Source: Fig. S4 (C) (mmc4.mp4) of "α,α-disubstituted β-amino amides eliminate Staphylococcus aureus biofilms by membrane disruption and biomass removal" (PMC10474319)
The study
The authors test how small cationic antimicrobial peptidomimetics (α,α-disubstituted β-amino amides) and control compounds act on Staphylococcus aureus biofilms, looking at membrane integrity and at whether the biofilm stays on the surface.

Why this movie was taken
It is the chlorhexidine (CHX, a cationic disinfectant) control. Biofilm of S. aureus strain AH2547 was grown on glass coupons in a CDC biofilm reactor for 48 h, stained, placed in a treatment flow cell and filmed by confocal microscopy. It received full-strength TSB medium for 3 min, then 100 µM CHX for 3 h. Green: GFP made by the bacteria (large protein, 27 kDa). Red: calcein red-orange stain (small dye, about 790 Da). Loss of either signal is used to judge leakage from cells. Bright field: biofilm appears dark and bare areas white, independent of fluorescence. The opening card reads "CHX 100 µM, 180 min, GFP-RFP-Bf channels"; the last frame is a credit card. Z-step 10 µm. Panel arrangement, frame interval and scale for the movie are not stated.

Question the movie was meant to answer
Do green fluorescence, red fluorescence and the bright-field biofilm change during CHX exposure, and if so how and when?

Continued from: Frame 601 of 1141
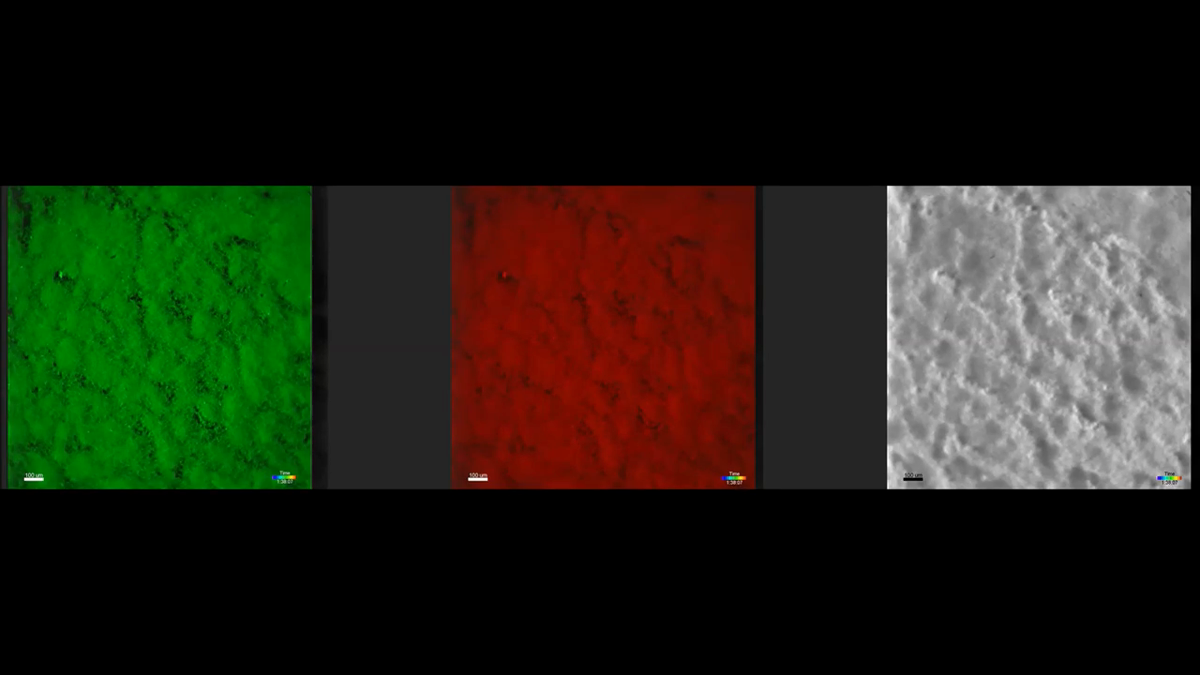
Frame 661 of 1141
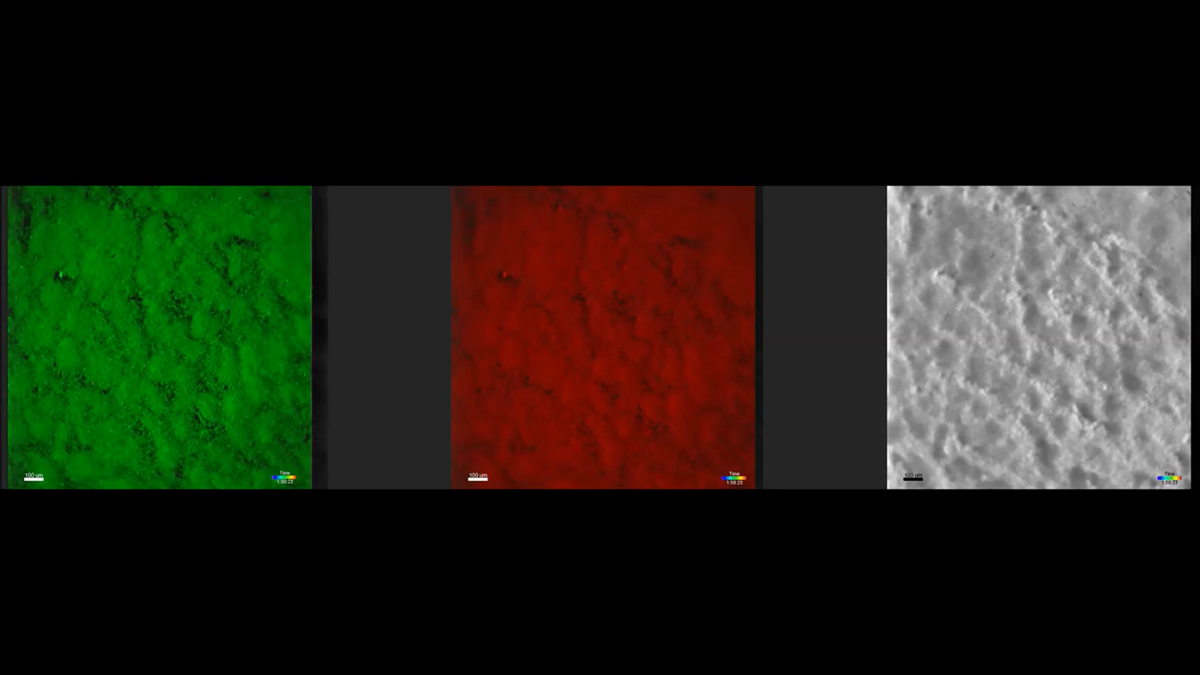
The biofilm stays attached between about 98 and 110 min on the clock while the GFP of its cells declines faster, by about 5%, and turns grainier. Crevices and mound flanks darken most, mound tops less, and dark specks now reach beyond the crevice borders. An untreated biofilm loses between 1 and 2% over this stretch with no added grain, so most of this change belongs to the chlorhexidine exposure.

It does not look like simple leakage: lesions large enough for a 27 kDa protein should release calcein at least as readily, yet calcein falls less, about 3 to 4% and close to its untreated rate, unless chlorhexidine is holding the dye back. Cytoplasmic acidification or gradual denaturation could dim the protein inside cells that have not leaked, and small groups of cells failing at different times could give the grain.

Bright field shows the same attached mounds with no bare glass, so cell loss on a large scale does not explain the dimming.

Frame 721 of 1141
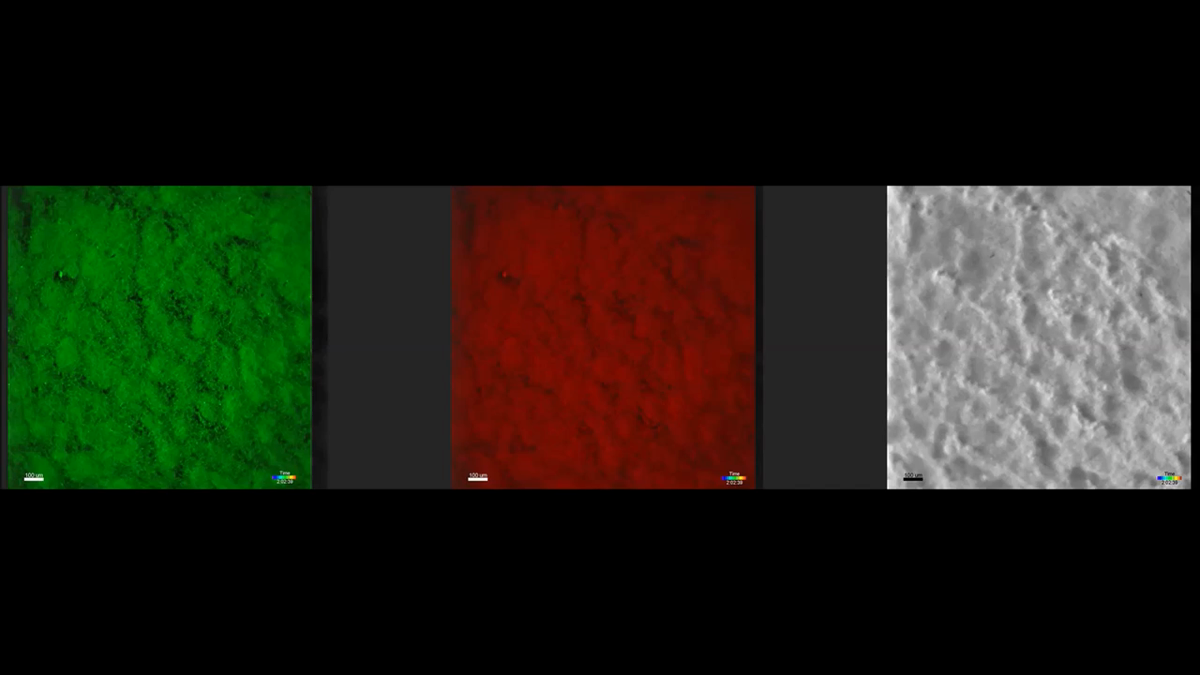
The biofilm keeps its structure between about 110 and 123 min on the clock, while its cells lose GFP faster than in any earlier interval, by about 6%. The decline now reaches mound tops as well as flanks, but cells in and beside the crevices remain ahead, and dark specks spread over the mounds between small bright clumps that stay in place. In the untreated biofilm GFP falls by about 2% here and no specks form.

Calcein also falls, by about 5%, roughly twice its untreated rate, but evenly and without specks. A slow, scattered leak could contribute to both signals. Even so, the protein's lead over the small dye, and its start at the crevices, fit a change of GFP inside injured cells at least as well: acidification, denaturation or clumping of the protein as chlorhexidine accumulates. The movie cannot choose between these.

No patch goes dark suddenly, as abrupt lysis of neighbouring cells would probably look, and bright field shows the same attached mounds and no bare glass, so detachment is not the cause.

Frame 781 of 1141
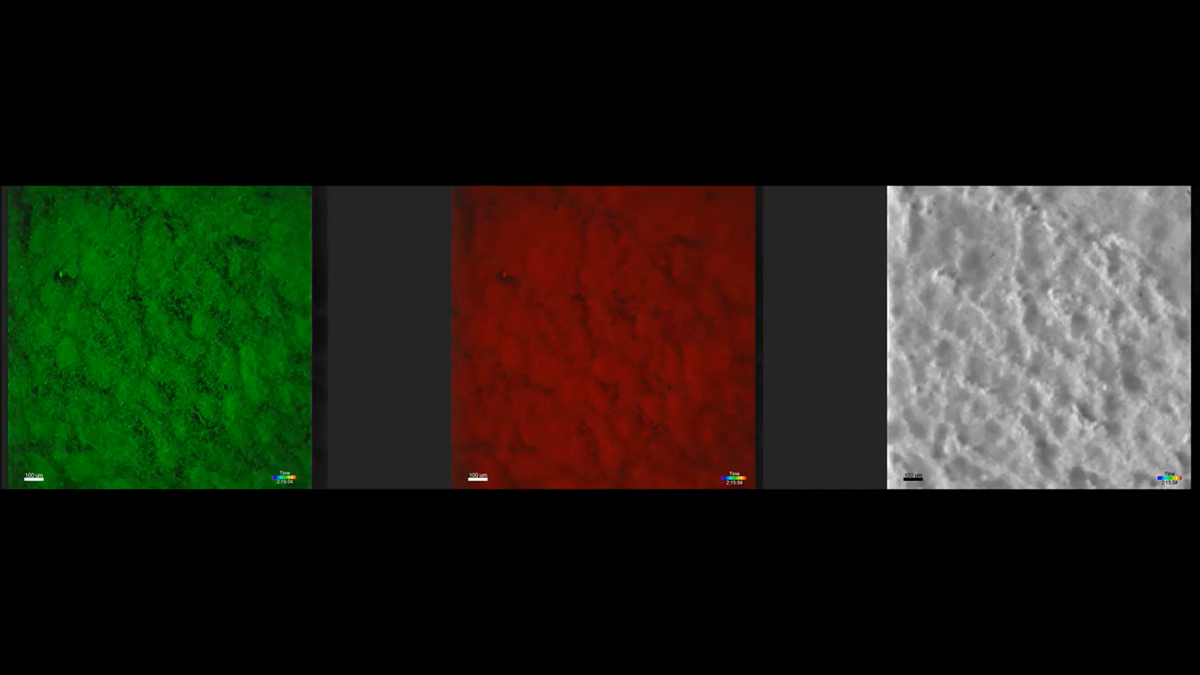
The biofilm's cells continue to lose GFP between about 123 and 135 min on the clock, by about 5%, a little more slowly than before. The loss covers the whole field, stays deepest around the crevices, and makes the mounds look increasingly speckled, although the small bright clumps hold their places. An untreated biofilm loses about 1% over the same stretch, so bleaching is a minor part.

Calcein falls by about 3%, again smoothly. Cells are therefore not emptying one large patch at a time, as abrupt membrane failure would probably cause. A gradual change of GFP within injured cells, or slow leakage or loss of scattered cells, could each produce the pattern. Cells that had lost their barrier outright should give up the small dye first, unless chlorhexidine binds it in place. More than two hours in, both reporters are clearly weaker, but neither has been released abruptly.

Bright field shows the same attached mounds with no bare glass, so loss of biomass on a visible scale is not responsible.

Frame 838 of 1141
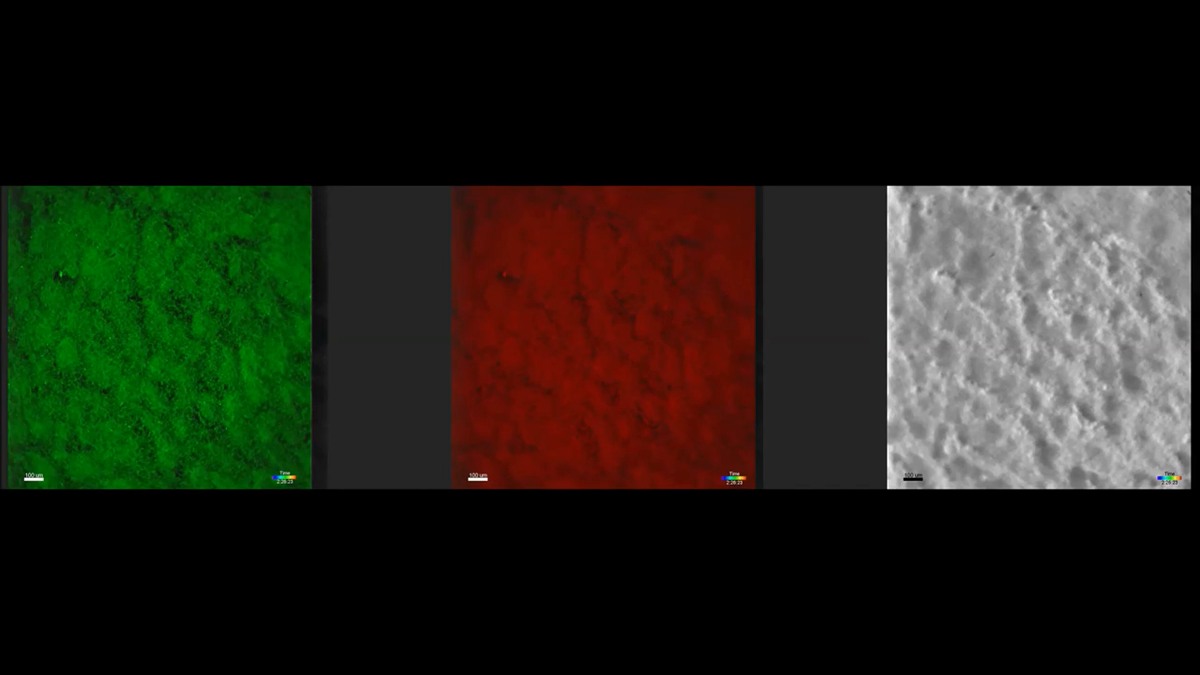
The biofilm keeps its structure between about 135 and 146 min on the clock, and its cells go on losing GFP, now more slowly, by about 4%. Calcein falls by about 3%, still without specks. The spread of dark specks is close to levelling off, so the cells or sites most easily affected have probably already changed.

Comparison with an untreated biofilm filmed the same way is useful here. By this time displayed GFP is down about 31% with chlorhexidine and 13% without, whereas calcein is down about 32% and 28%. Most of the calcein decline is therefore what imaging and ordinary efflux would produce, and the clearest drug-associated change is in GFP. A decline this steady also suggests that little new GFP is being made, as expected if chlorhexidine has arrested or killed the cells; that is a guess, since protein synthesis in a mature biofilm may already be low.

Bright field shows the same mounds, still attached and with no bare glass, so the matrix and its adhesion to the surface remain intact at this scale.

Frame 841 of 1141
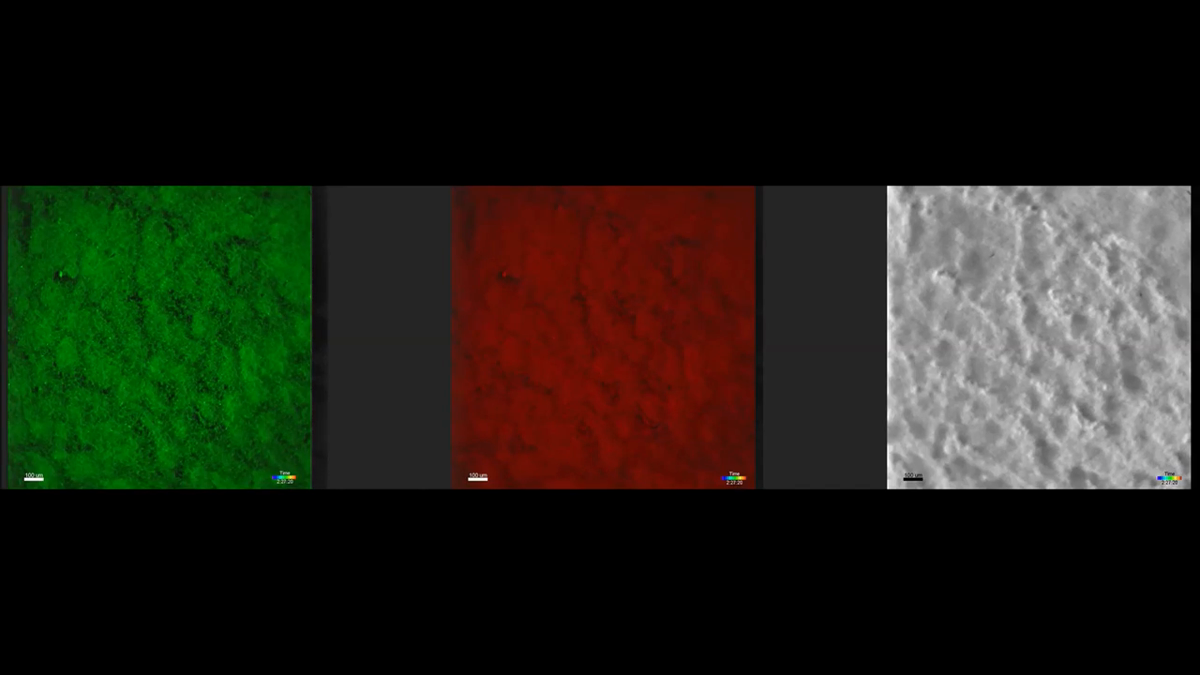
The biofilm does not visibly change over this short interval, under a minute at about 146 to 147 min on the clock. Its cells keep both GFP and calcein at nearly the levels just reached, the small GFP-bright clumps and the dark gaps beside them stay in place, and the same mounds remain attached in bright field with no bare glass. With images less than half a minute apart, sudden emptying of a whole patch of cells would show as a lasting local dark area, and none appears.

Calcein's pattern softens slightly by the end while its overall level holds. Dye spreading out of cells is an unlikely cause at this speed, since the crevices do not fill in and video compression refreshes the picture at this point. An interval this brief cannot test the slow GFP decline.

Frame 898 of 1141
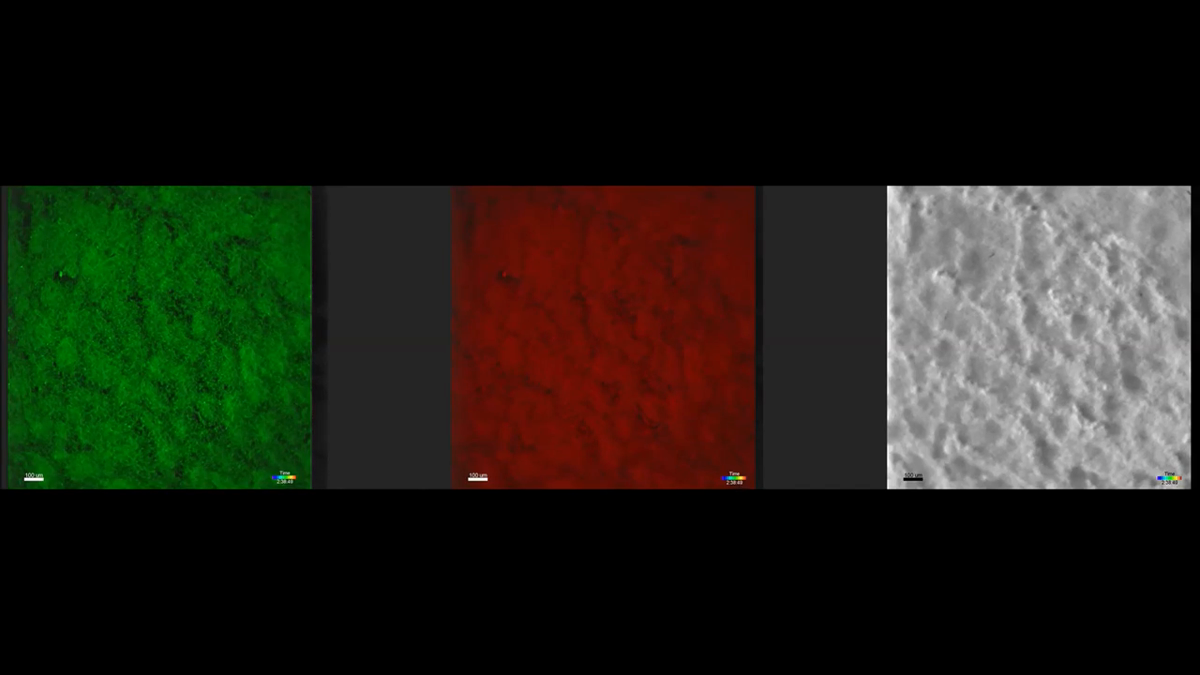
The biofilm does not visibly change in structure between about 147 and 159 min on the clock, while its cells continue to lose GFP, by about 3 to 4%, and calcein, by about 2%. Both losses are slower than half an hour ago, and the speckled GFP pattern changes little, so the response appears to be levelling off rather than building toward collapse. The small GFP-bright clumps and dark gaps keep their places, and bright field shows the same attached mounds with no bare glass.

This slowing also bears on lysis. In other work, *S. aureus* cells damaged by some drugs can be broken open by their own wall-cutting autolysins, which would release dye and protein together. No patch loses both here, so widespread, synchronous lysis has not followed, although scattered cells could still be breaking open unseen. If the drug has inactivated enzymes, injured or dead cells could remain as partly filled, unlysed bodies, but that is a guess; living cells with mostly intact membranes could look similar.

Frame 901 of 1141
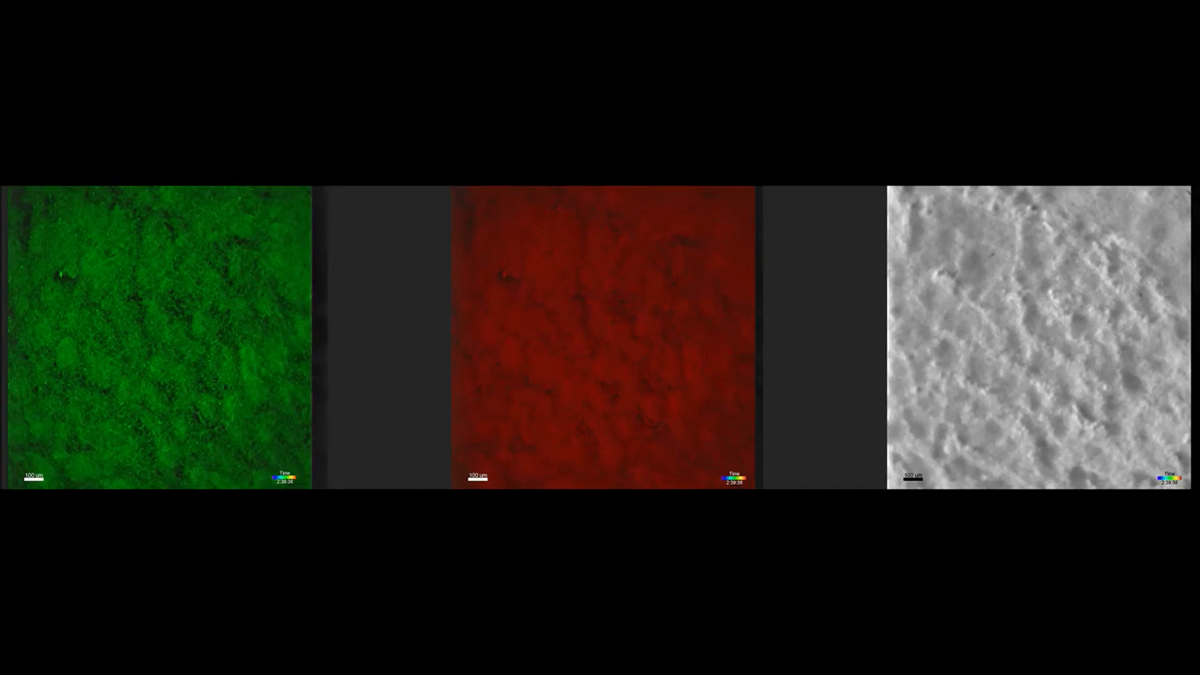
The biofilm does not visibly change over this short interval, under a minute at about 159 to just before 160 min on the clock. Its cells keep both GFP and calcein at nearly the same levels, and the same mounds remain attached in bright field with no bare glass.

One small clump, standing in a dark pit, is a useful local test: it still carries GFP and also shows a calcein spot, and neither goes out, although both are dimmer than at the start. Cells there are probably more open to the flowing drug than those buried in mounds, so exposure alone does not guarantee that cells empty. The thin layer around the clump, by contrast, has lost much of its GFP, as crevices elsewhere have, so cells at exposed sites do not all respond alike. The clump could instead be injured or dead cells whose contents are trapped. An interval this brief says nothing about the slow GFP decline.

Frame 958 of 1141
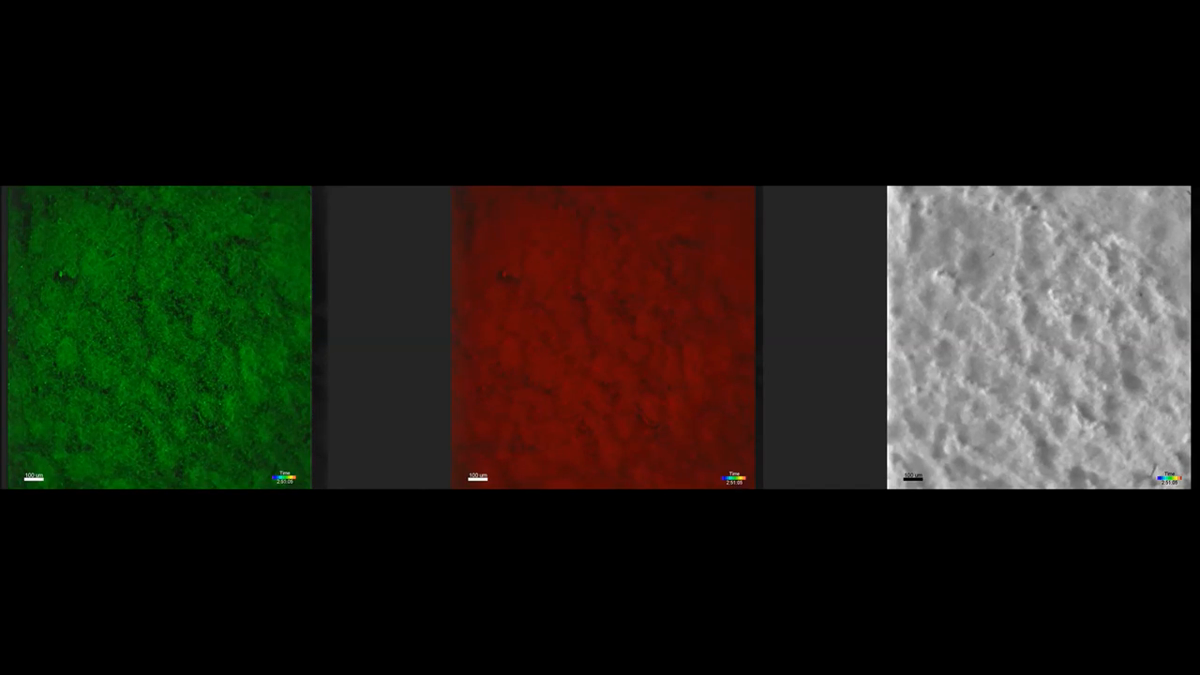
The biofilm stays attached between about 160 and 171 min on the clock, and its cells lose a further 3% of GFP and 2% of calcein, continuing the slowing decline. The clump in the dark pit keeps both signals. One small local event stands out: at about 160 min a thin, straight dark line roughly 70 µm long appears near one margin of the field in bright field, with a lighter strip beside it, and then stays. It could be a small tear or lifted edge in the layer, or a particle that has settled; the strip is no brighter than ordinary mound borders, so bare glass is not shown.

Other work at this dose helps weigh the explanations. In free-floating *S. aureus* given 100 µM chlorhexidine, electron microscopy showed wall and membrane damage within a minute and dense clumps inside the cells, but no general coagulation of cytoplasm and only a slight loss of viability over 4 h [PMC7764955]. Wholesale coagulation trapping both reporters is therefore less likely here than partial injury that spares much of the contents, although continuous flow could let the anionic biofilm accumulate more drug. The movie cannot tell whether the cells are alive.

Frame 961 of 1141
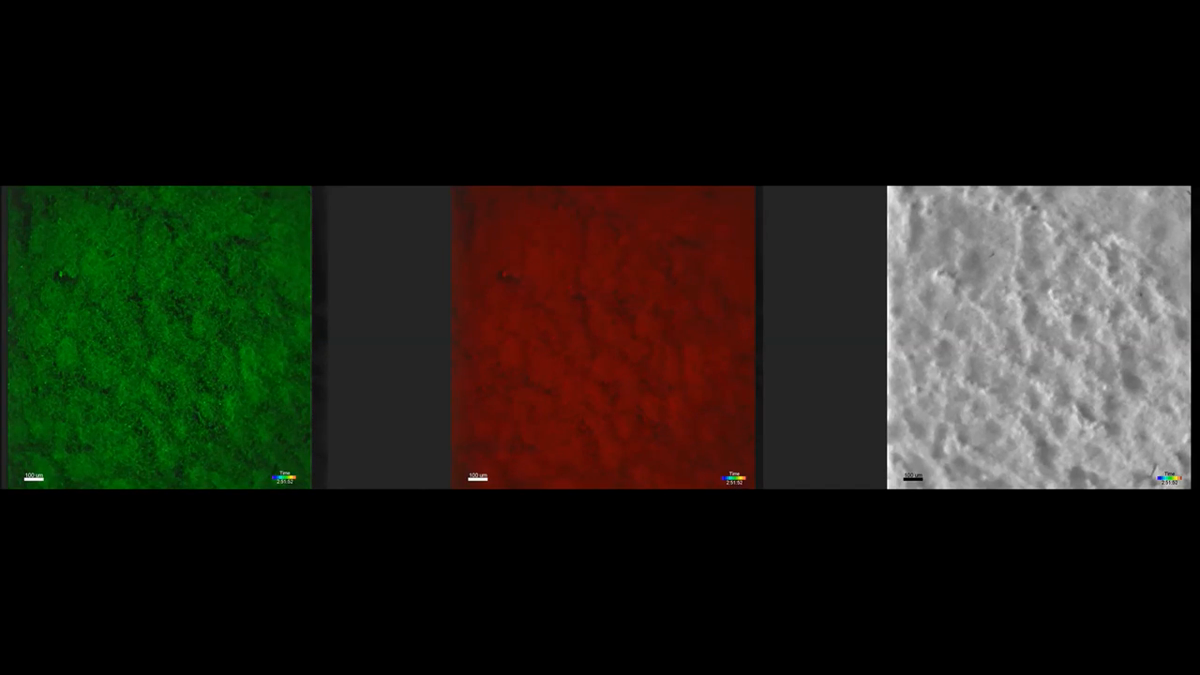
The biofilm does not visibly change over this interval of under a minute, at about 171 to 172 min on the clock. Its cells keep both GFP and calcein, the clump in the dark pit still carries both signals, and bright field shows the same attached mounds with no bare glass. Slight softening of the fine GFP pattern is within compression flicker.

Such a brief interval can rule out only coordinated failure. A coccus is about a micrometre across, so a freely permeable cell could lose unbound calcein within seconds, and many cells opening together would dim a patch between successive images. Scattered single cells failing at different times would be hidden, because each spot of signal averages many cocci. A small leaky or lysed minority therefore remains possible, and could contribute to the slow GFP drift, but most of the community still retains both reporters.

